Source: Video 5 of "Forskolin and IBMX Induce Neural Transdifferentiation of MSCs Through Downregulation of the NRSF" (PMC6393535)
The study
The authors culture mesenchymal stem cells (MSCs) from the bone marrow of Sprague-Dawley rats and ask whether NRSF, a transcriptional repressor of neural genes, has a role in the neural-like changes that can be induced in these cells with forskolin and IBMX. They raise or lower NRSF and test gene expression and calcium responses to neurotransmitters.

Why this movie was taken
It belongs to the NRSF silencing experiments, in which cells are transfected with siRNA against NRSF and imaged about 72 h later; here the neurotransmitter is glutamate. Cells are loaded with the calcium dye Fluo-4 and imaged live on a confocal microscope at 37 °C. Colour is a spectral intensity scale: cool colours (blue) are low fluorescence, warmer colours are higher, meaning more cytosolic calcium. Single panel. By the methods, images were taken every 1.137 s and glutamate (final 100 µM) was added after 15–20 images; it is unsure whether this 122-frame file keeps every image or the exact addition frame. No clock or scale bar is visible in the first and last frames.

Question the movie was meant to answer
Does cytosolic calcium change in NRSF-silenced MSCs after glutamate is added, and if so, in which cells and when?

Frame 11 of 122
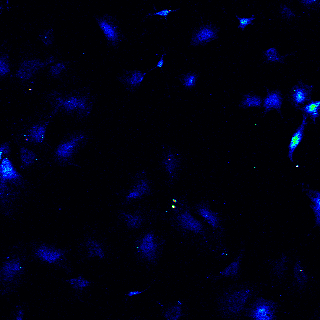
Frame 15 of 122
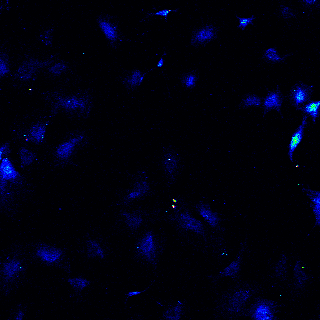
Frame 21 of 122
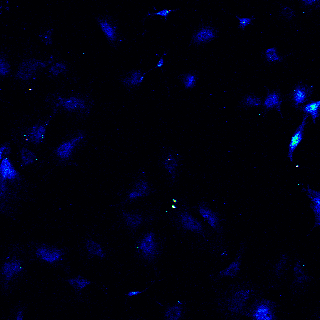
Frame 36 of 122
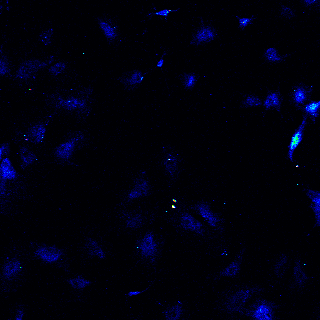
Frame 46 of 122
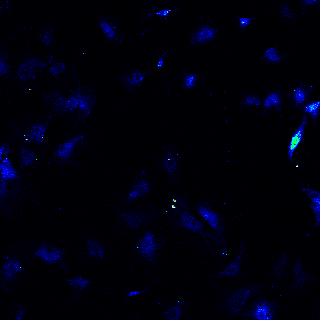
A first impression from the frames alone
The cells that lose calcium earliest appear to be the ones that fire later. Seen: the compact cell near the spindle cell, the compact upper-middle cell, one cell of the central pair and the cell left of that pair were the first to dim (frames 9-11), with the slender cell also early. The compact cell near the spindle cell lost more than half its signal. The same compact cells, the slender cell, the pair and the cell left of it supply much of the later firing, while many late or weak fallers stay low. Inference: the opening level in these cells may be the end of an earlier raised-calcium episode, and the fall plus later pulses may be one long cycle of release, clearance, store refilling and renewed release. If so, later firing depends on the cell's state before the stated addition rather than on glutamate alone. The spindle cell, which slipped only slightly at first and later rose strongly, is an exception. The link was noticed after the fact and it is not certain which cell of the pair fell first.

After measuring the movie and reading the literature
Calcium signal falls, then some cells pulse
In this one movie 41 of 43 measured cells lost calcium-dye signal within a few frames of each other, and 12 of those 41 later fired; the frame at which a cell began to fall did not predict which ones, while cells that dimmed faster may be more likely to fire, a link that rests largely on the cells that suggested it.

The first reader proposed that cells losing calcium earliest are those that fire later, and that both belong to one long cycle running before glutamate. The tests that would settle the cause (marked addition, buffer-only addition, long baseline) cannot be run on this file.

The ingredients are real. After undoing the colour scale, 41 of 43 measured cells fall by more than 5%, and 12 of the 41 later fire. All 6 named cells do both: the compact cell near the spindle loses 57% then pulses at frames 63-88; the upper-middle compact cell loses about 37% then pulses from frame 58. Drift is at most 0.1 pixel and isolated specks keep their brightness.

The start of the fall does not single out firers: rho -0.18, p=0.26, medians 8.75 and 10.0; two named cells rank 21st and 28th. Five cells that fall 36-48% never fire. Speed does better. Cells reaching -15% sooner fire more (rho -0.46, AUC 0.20, p=0.003), and this survives control for noise and brightness (-0.55). Fall size also separates groups weakly (AUC 0.70, p=0.043), with 7 of 13 deepest fallers firing against 5 of 28 others. These count for the reader. But the five cells that inspired the claim carry much of it: without them -15% time gives AUC 0.34, p=0.20, controlled rho -0.35, p=0.042, and half-fall time does not separate firers over all 41 (AUC 0.45). Many metrics were tried without correction, and only 7 firers remain, so this is an underpowered lead, not a result.

The long-cycle reading fits poorly. Signal is flat for seven frames, then the population turns down. A loose particle jumps at frames 7-8 and settles by frame 10. I infer that the bath addition disturbed the dish; temperature, dilution, pH or a true calcium drop are untested. Against this, the methods put addition later and one edge cell rises from about frame 5. Two of four dopamine movies dip before responding, and dip size there does not predict response in either.

Supplemental Figure 5B already plots the fall and later pulses for four cells of this field, without comment. Known work covers MSC oscillation heterogeneity and pre-existing calcium states. What would be new is only the speed link.

One consequence: counting responders against the starting level gives 8 cells after frame 30, one already raised; counting against the trough gives 15.

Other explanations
1. Tail of an earlier raised-calcium episode, one long cycle (first reader): about 8%. For: the named cells fall and later pulse; ROI 11 and 14 end below F0. Against: flat start then a near-joint turn down in firers and non-firers; firing starts about 30-60 frames after the fall, while pulse spacing in ROI 11 and 14 is mostly 8-11 frames; 5 deep fallers never fire. Untested: recording before frame 1.
2. Fall speed marks a faster-clearing, more excitable cell state (can coexist with the best reading): about 20%. For: -15% time AUC 0.20, 12 versus 29 cells, surviving noise and brightness control (-0.55). Against: post hoc on the same cells, weak without the five named (AUC 0.34, p=0.20), half-fall time does not separate firers over all 41 (AUC 0.45). With 7 firers left this is underpowered rather than a clean null. Clearance itself unmeasured.
3. Optical artefact (focus, bleaching, gain): about 7%. Against: fixed specks and position, flat start. Black-clipping can exaggerate falls in dim cells but does not make the turn.

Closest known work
Nearest: source PMC6393535 (opened), Supp. Fig. 5B, same field, fall then pulses in four cells. Left as new: only a possible across-cell link between fall speed and firing, not established.
PMC5199124 (opened, passages): pre-existing cell states shape ATP calcium responses, variability mostly from IP3 receptor; same idea that state sets response, but no pre-response fall in the passages read.
PMC4203723 (opened, passages): human MSCs vary in spontaneous calcium oscillation (about 81% on glass) and a silent subset starts under stretch; same mixture and mechanical sensitivity, no fall-then-fire relation in the passages read.
PMC3903530 (not opened, search summary only): cell-specific spike decay and oscillation frequency in histamine-treated HeLa cells.

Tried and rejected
Onset as predictor (no relation). First exponential fit gave time constant rho about -0.6 but -0.25 to -0.42 once the fit window stopped before most later firing: partly leakage. Half-fall time looked strong (-0.44, p=0.007 without named cells), but slow fallers still declining bias that firing score; rescored as rise above running minimum it does not separate firers over all 41. Whole-trace noise over-controls because pulses inflate it, so quiet-frame noise was used. Noise correlated with firing (0.54) and F0 against it (-0.43) before control. Spatial clustering of firing, onset, slope or half-fall: none (Moran p>0.3). Drift: none. Sibling dip size versus response: none.

